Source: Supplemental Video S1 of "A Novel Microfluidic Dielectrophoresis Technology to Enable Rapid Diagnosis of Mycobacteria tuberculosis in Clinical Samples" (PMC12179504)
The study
The authors test a microfluidic chip that uses dielectrophoresis (forces on particles in a non-uniform alternating electric field) to handle Mycobacterium tuberculosis from human sputum before microscopy and PCR. Sputum is thinned with dithiothreitol and detergents, diluted in deionised water, filtered, and pumped over arrays of interdigitated electrodes.

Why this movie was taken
It is part of the device optimisation and shows the primary electrode bed in real-time flow. Bacteria are stained with a BacLight fluorescent dye, which is not specific for M. tuberculosis, so other bacteria may also be stained; sputum debris can also be visible. Imaging is by fluorescence with a green (GFP-type) filter, shown in grey, in a single panel. The field is on for part of the movie and is later switched off. The camera was paused and then restarted at t = 45 s, so the recording is not continuous. Whether the sputum was from a patient with tuberculosis or spiked, the magnification, the scale and the frame interval are not stated for this movie. No clock is visible in the first and last frames.

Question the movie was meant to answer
How do fluorescent particles in flowing sputum behave at the electrodes while the field is on, and after it is turned off?

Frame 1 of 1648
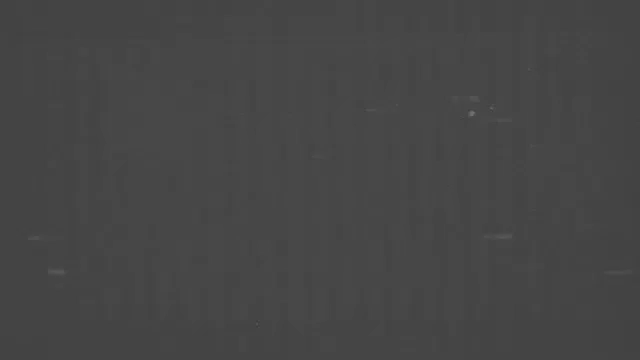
The system is a stream of thinned sputum carrying stained bacteria and host debris over interdigitated electrodes. Dithiothreitol cuts the disulphide bonds that cross-link mucins, freeing bacteria from the mucus gel, while deionised water dilutes the salts. Low conductivity matters because a bacterium with a conductive, ion-rich interior can then polarise more strongly than its surroundings and be pulled toward the strongest field, typically at electrode edges. *M. tuberculosis* also has a thick, lipid-rich mycolic acid envelope, which shapes its response at a given frequency. Flow drag opposes this pull, so capture depends on which force wins; switching the field off tests whether held particles depend on it or have simply stuck.

At this moment most visible particles are travelling with the flow: they are sparse and smeared during exposure into short streaks sharing one axis. A few compact spots, including the brightest, are not smeared, so they are probably slow or stationary, either held by the field or adhering to the surface. One frame cannot separate these, nor show whether the field is already on. No rows of particles mark the electrode edges, so there is little accumulation yet. BacLight brightness alone cannot identify any particle as *M. tuberculosis*.

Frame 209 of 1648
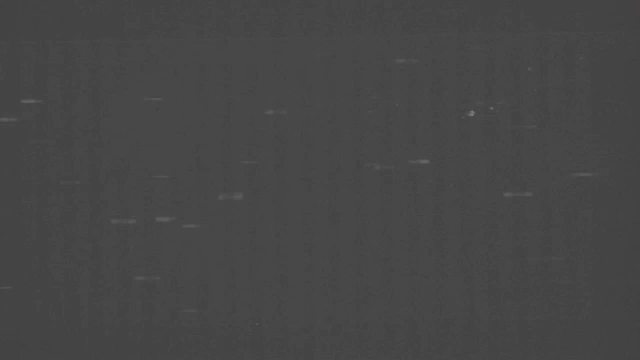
The stream still carries most stained particles straight across the electrode bed, and flow drag is clearly winning for those in view. The streaks keep one common axis and stay stretched along the whole bed, with no consistent shortening that would show particles braking. The current frame holds more of them, but the count rose and fell in between, so bacteria and debris are probably arriving unevenly.

The compact spots, including the brightest, have kept their positions, which confirms the earlier suspicion that they are stationary. They were there from the start, and passing particles have not visibly built up beside them, so they could be adherent debris or bacteria as easily as field-held cells.

No rows have formed at the electrode edges. Either the field is not yet on, or it is too weak for these particles: dielectrophoretic pull falls steeply with height above electrodes, and the broader, blurrier streaks probably come from particles outside the focal plane. The frames cannot decide between these.

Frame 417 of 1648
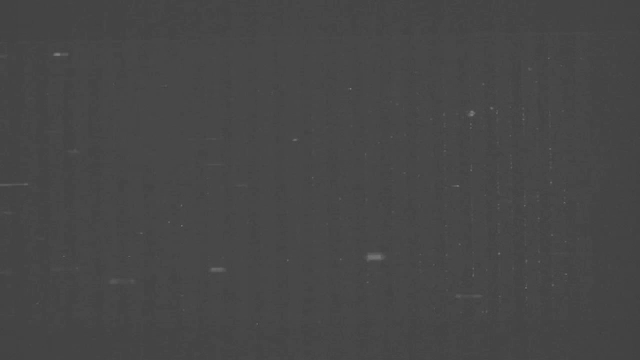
Bacteria and other small stained particles are now being held on the electrode bed, so for them the field is beating flow drag. A few pinpoint, unsmeared spots lodge in the first third of the interval, on what become the capture rows. They then multiply, from about 24 resolvable fixed spots at frame 340 to over 130 by the end, into evenly spaced rows running across the flow. Random sticking would scatter them; instead the rows follow the borders of the faint bands of the electrode pattern. Attraction to strong-field electrode edges (positive dielectrophoresis) is therefore the likeliest mechanism.

The build-up accelerates rather than starting in one step. The field was probably on by about frame 280, but it may have been on earlier, with trappable particles only now arriving in number.

Capture is strongest at the end the stream comes from: particles that can be followed travel from the dense end toward the sparse end, so the first electrodes they meet are doing most of the stripping. Those still passing, some broad and bright, are probably too high above the electrodes or respond too weakly. The long-standing bright spots preceded the rows, which favours adhesion.

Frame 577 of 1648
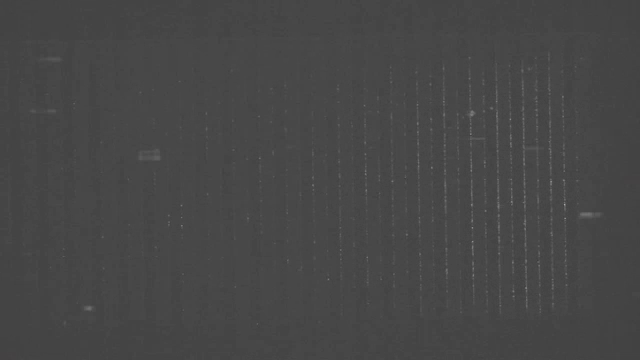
Trapping is outpacing loss and speeding up: the electrodes add small stained particles, probably bacteria and fine debris, about four times faster than late in the previous interval, and scattered beads of signal have filled into nearly continuous lines. The lines stay thin and fixed, running across the flow without visible release, which strengthens the case for positive dielectrophoresis at electrode edges. An accelerating gain shows no sign of saturation, so capture seems limited by how fast trappable particles arrive and are drawn down.

Stronger and weaker lines alternate, perhaps because the two edges of each electrode trap unequally. New, fainter lines have appeared toward the sparse end while the dense end stays ahead. Streaks still travel from the dense end to the sparse end, so progressive depletion of the stream explains this well, although an uneven field is not excluded.

Large, blurred particles still stream over loaded lines. Dielectrophoretic force rises faster with size than drag, so size alone should not save them; they are probably too high or weakly polarised. The long-standing bright spots have not moved.

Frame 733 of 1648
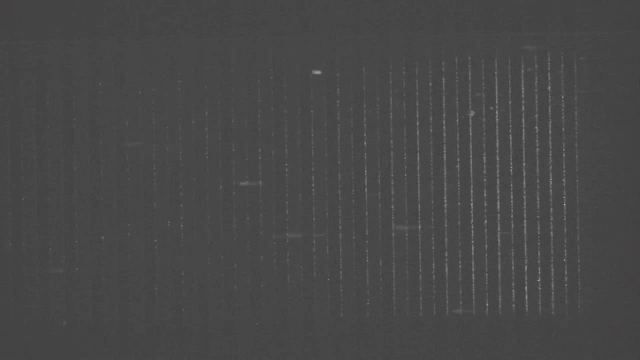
The electrodes are still capturing faster than flow strips particles away, and the trapping zone now spans almost the whole bed. Small stained particles, probably bacteria and fine debris, have made the dense lines more continuous, while weaker lines between them and toward the sparse end have filled in. Distinct bright beads keep their places on the lines, so held particles are neither rolling off nor visibly sliding along the edges. The lines remain thin, with no chains bridging the gaps, as expected if each particle sits in a narrow field maximum.

The outermost line at the dense end is fainter than its neighbours, which complicates simple depletion from an inlet there. That electrode may have a weaker field because it lacks a neighbour on one side, or particles may need some distance to descend.

A temporary rise in passing streaks again suggests uneven delivery. Some large particles cross loaded lines without stopping, so capture remains selective or height-limited.

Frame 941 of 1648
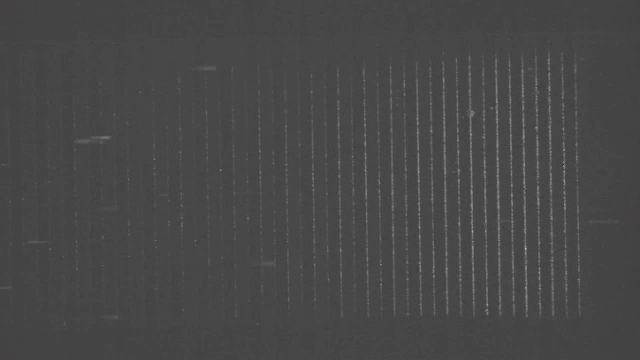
The electrodes are still capturing more than flow removes, but the gain over this interval is gradual. Small stained particles, probably bacteria and fine debris, have smoothed beaded lines into more continuous ones, most visibly midway along the bed and on the weaker alternate lines. Lines at the sparse end remain faint and broken, so the capture gradient persists. The outermost line at the dense end has narrowed the gap with its neighbours, so that edge clearly traps, though probably more slowly. Lines stay thin and fixed, with no visible release or bridging, showing that hold remains stable as load rises.

Large particles continue to escape. Some bright ones appear compact or only slightly smeared, then are gone later, so they were probably moving slowly. Slow flow is expected near a channel wall; if that wall is the electrode floor, weak polarisation explains their escape better than height does. A brief hold followed by release is also possible. The long-standing adherent spots remain.

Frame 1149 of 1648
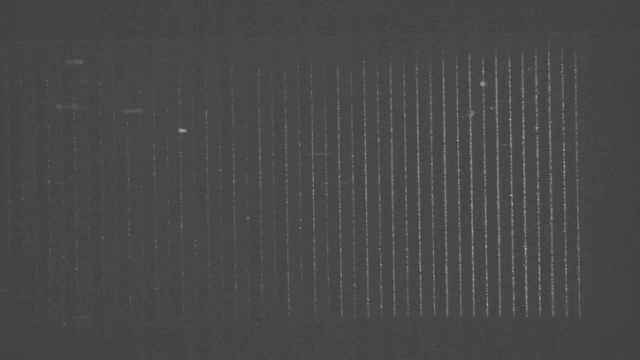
Trapping remains stable, but net capture is slowing: the electrodes hold their load against flow and add to it at only about half the previous interval's rate. The small stained particles, probably bacteria and fine debris, form the same thin, fixed lines, with no visible release or broadening, and the gradient toward the sparse end persists. The gain is proportionally larger in mid-bed than at the dense end.

The slowing shows even on sparse-end lines whose edges are mostly empty. Filled trapping sites cannot explain that, so the supply of small trappable particles is probably falling, although large streaks keep coming. Bleaching could hide some gain, but the old adherent spot has not dimmed enough to account for it.

Large particles mostly still pass as streaks, but at different speeds. Near the sparse end, one bright, barely smeared particle is creeping downstream across several lines, far slower than the streaks, so it is slowed but not captured. Another compact bright particle has only just come into view at the dense end, and one sighting cannot show whether it is held. The long-standing adherent spots are unmoved.

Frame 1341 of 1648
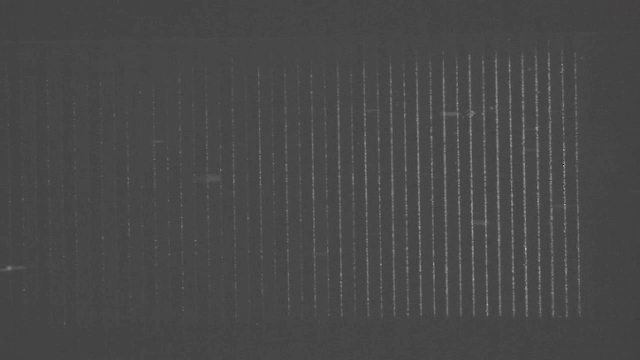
The electrodes are still holding their load, so the field is almost certainly still on, but net capture has nearly stopped: line signal rises only about 4% over the interval, along the whole bed. The captured particles, probably bacteria and fine debris, form the same thin lines, bead for bead, with no visible release or broadening.

Because mostly empty sparse-end lines have levelled off too, the stream is probably running short of small trappable particles, rather than the electrodes running out of room. Slight bleaching could mask a small remaining gain.

The two compact particles left open last time were not captured. Both creep downstream across the lines toward the sparse end, the brighter one at roughly half the typical streak speed and the other much more slowly and unevenly. They are probably near a wall, and the slower one may be tugged briefly by successive electrodes without being held.

Passing streaks rise and fall in number, while the lines persist even when few particles arrive. The load is therefore retained by the electrodes, not simply replenished from the stream. The long-standing adherent spot remains.

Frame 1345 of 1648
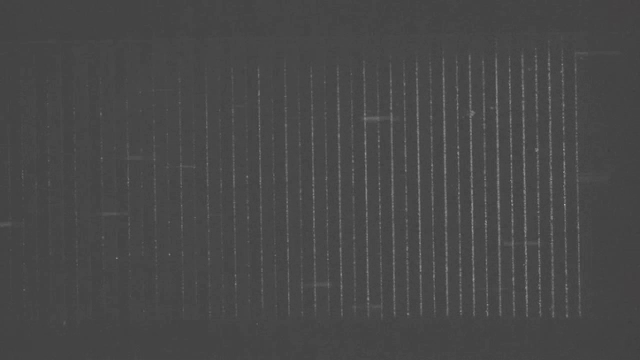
The electrodes are still holding most of their captured particles, so the field is almost certainly still on, but the load has been redistributed downstream. The lines keep their positions, yet at the dense, upstream end the weaker alternate lines have lost about 30% of their signal and the stronger ones about 10%, while many lines from mid-bed toward the sparse end are 20-40% brighter. No plume of released material is caught in transit.

That is too much for four frames. Together with an entirely different set of passing particles, it marks the camera pause and restart, with unseen time between them. Streaks are now about 1.4 times longer, and the adherent spot has not brightened as a longer exposure would make it, so the stream is probably faster. Stronger drag would strip the weaker upstream edges first, and some particles could be caught again at edges downstream; the gap hides the transfer itself.

Several bright beads have also gone or sit elsewhere along the same edges, through sliding or replacement. The adherent spot has not moved, as expected if it is stuck to the surface.

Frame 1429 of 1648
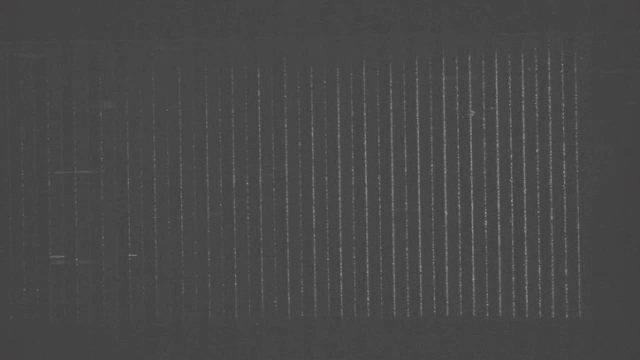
The electrodes are still holding their load against flow, so the field is almost certainly still on, but the balance keeps shifting slowly downstream. Sparse-end lines gain about a fifth and mid-bed lines about a tenth, while dense-end lines lose about 4%. The captured particles, probably bacteria and fine debris, stay in thin lines on the same edges, with no washout. Streaks crossing the bed remain longer than before the pause, as expected if the stream is still faster.

Most distinct beads on the dense-end lines keep their places throughout. That stability makes the abrupt rearrangement in the previous four frames hard to explain by ordinary particle turnover, and strengthens the case that it spanned the camera pause.

Toward the sparse end, small particles are arriving and being trapped faster than they are lost. They could be fresh from the stream or shed from upstream edges; the frames do not show which. Individual hold can still fail there: two bright beads stay put early in the interval but are no longer distinct by its end. A few bright, short streaks also cross this region, consistent with slow movement near a wall, but they are not shown to be captured.

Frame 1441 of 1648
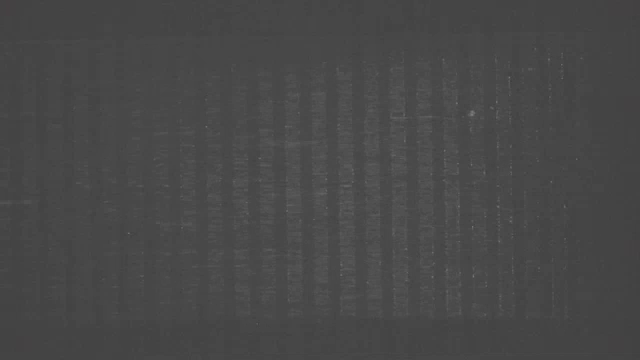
The electrodes have lost their hold and flow is carrying the trapped particles away, almost certainly because the field was switched off. Nearly all the thin lines collapse together within a few frames, whereas exhausted capture or a flow surge would probably erode them unevenly. Without the field, induced polarisation vanishes, so bacteria and fine debris have only adhesion to resist drag.

Released material forms a diffuse, finely streaked haze. Its alternating bands are probably optical, from metal electrodes hiding or brightening passing particles, rather than renewed trapping. The haze clears first at the dense end while extending toward the sparse end, which strongly supports flow in that direction and an inlet at the dense end. This clearing lags behind the long-streaked particles, as expected if the released cells start in slow fluid near the floor.

Scattered beads remain on some edges and have probably stuck. The older bright spot also stays, confirming that it does not need the field.

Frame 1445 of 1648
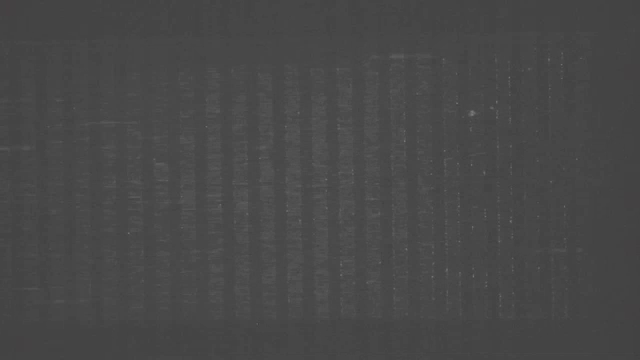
The released particles are being swept downstream as a band, leaving a smaller population behind. The haze of probable bacteria and fine debris has thinned further over the dense-end electrodes and strengthened toward the sparse end. Both its trailing and leading sides have shifted the same way, which fits transport by flow and argues against simple fading of the stain. No lines re-form as the haze crosses electrodes that trapped such particles earlier, supporting the view that the field is off. The band has no sharp rear, probably because particles at different heights move at different speeds in the sheared flow.

As the haze clears, beads stand out on the dense-end edges, and most hold their places. These particles resist drag without apparent field support, probably through contact adhesion or mucus residue, although delayed release remains possible. Release is therefore rapid for most of the load but incomplete so far.

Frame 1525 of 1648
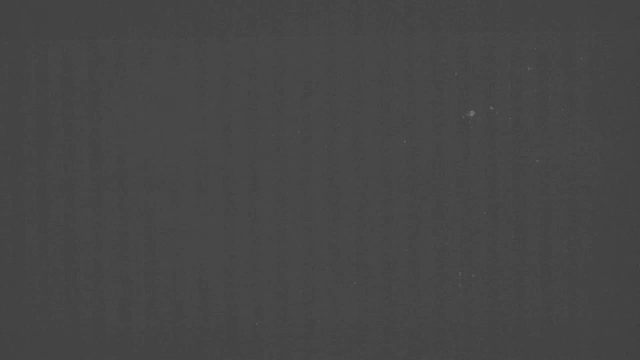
The system first finishes flushing its released load, then loses most of what stayed behind. The haze of probable bacteria and fine debris leaves within about the first half of the interval, clearing last toward the sparse end, as expected for washout in that direction. More than 200 beads then hold fixed positions on the electrode edges while occasional large particles still stream past, so this remainder resists ordinary drag.

Late in the interval, some passing particles abruptly smear into streaks up to about twice as long, while the old adherent spot does not brighten, so the flow has surged rather than the exposure lengthened. Over roughly the next nine frames about nine in ten beads disappear. Stronger drag from this surge is the likeliest cause. It may be a deliberate flush: in another study using a dielectrophoretic chip for *M. tuberculosis*, captured cells were eluted in buffer after the current was halted (PMC10433858). Removal of a weak remaining field is not excluded. The beads kept a steady brightness until then, which argues against compression slowly erasing them. No plume is seen, but fast particles would smear too thinly to show.

Most of the remainder was therefore only weakly held; only the few survivors now clearly look stuck.

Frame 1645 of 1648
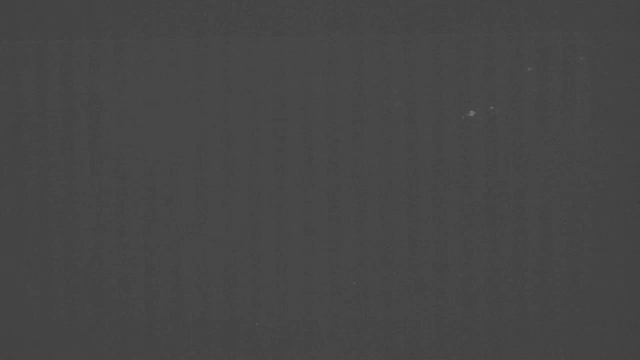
The electrode bed is now nearly empty, and nothing is being recaptured, as expected with the field off. Several of the leftover beads vanish early in the interval, then little more changes. The old adherent spot, its close neighbour and a few dim beads keep their positions to the end, so these are the likeliest to be truly stuck, by contact adhesion or mucus residue. Most of them sat at the same places before capture began, so they are not leftovers of the trapped load.

The faintest survivors are hard to count: one bead fades from view and returns at the same place, so it was probably at the detection limit.

No streaks are seen at all. After the surge the stream may carry few stained particles, may move them too fast to leave a visible smear, or may have stopped; without tracers, these look alike. Overall, nearly all of the captured load was held reversibly: most left when the field apparently went off, and most of the rest when the flow surged. The movie cannot show how much of it was *M. tuberculosis*.

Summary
Thinned sputum carries stained bacteria and debris over electrodes, where dielectrophoretic pull competes with flow drag. The frame interval is not stated; if the jump at frames 1341–1345 is the 45 s restart, playback runs near 30 frames per second.

Through frame 209 (about 7 s), particles pass as streaks, all travelling toward what becomes the sparse end. The first held spots appear around frames 235–295 and form regular rows by frame 417 (about 14 s). Line signal grows fastest around frames 577–733, then slows along the whole bed and is nearly flat by frame 1341 (about 45 s), densest at the upstream end. Large particles mostly pass.

After the unseen gap, streaks are about 1.4 times longer, suggesting faster flow; upstream lines have lost signal and many farther downstream have gained. Nearly all lines collapse between frames 1432 and 1435 (about 48 s) into a haze that moves downstream and clears by about frame 1490. More than 200 beads stay until a flow surge near frame 1516, and about nine in ten are gone by frame 1525. At frame 1645 (about 55 s) the bed is nearly empty, and most remaining spots match positions from before capture.

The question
While the field is apparently on, small fluorescent particles leave the stream and stay on thin, fixed lines along electrode edges, gradually accumulating (frames 417–1341), while many large ones pass. When it is apparently turned off, most of the load detaches within a few frames and washes downstream (1435–1445); most of the remainder leaves only when flow later surges (1516–1525).

The movie answers clearly that capture is stable and largely reversible. Otherwise it is partial: switching times and flow changes are inferred, the pause hides some of the field-on period, and line brightness is not a particle count. BacLight cannot show how many captured particles were *M. tuberculosis*, nor can the movie measure capture efficiency.

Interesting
1. Capture is strongest upstream, and growth slows at the same time on full and nearly empty lines. Depletion by the first electrodes and a falling supply of trappable particles fit better than saturation. The pattern is clear; the cause is moderately supported. Test by counting small particles upstream and downstream, then adding fresh sample.

2. Neighbouring lines alternate in strength (577, 1341), and the weaker upstream lines lost about 30% across the pause while the stronger lost about 10%. In mid-bed the stronger lines sit on the downstream borders of the haze bands seen at release, so drag may help decide which edge holds cells. I am fairly sure of the alternation, not the cause; optics could contribute. If reversing flow swaps the strong and weak lines, drag is responsible.

3. Large particles repeatedly cross loaded lines. They may be weakly polarised clumps, host debris or mucus-bound bacteria, or simply travel too high. Escape is clear; identity and height are unknown. Combine species-specific and host-DNA stains with depth-resolved imaging and a frequency sweep. If bacteria are inside, escape means lost sensitivity, and stronger mucus digestion should improve capture.

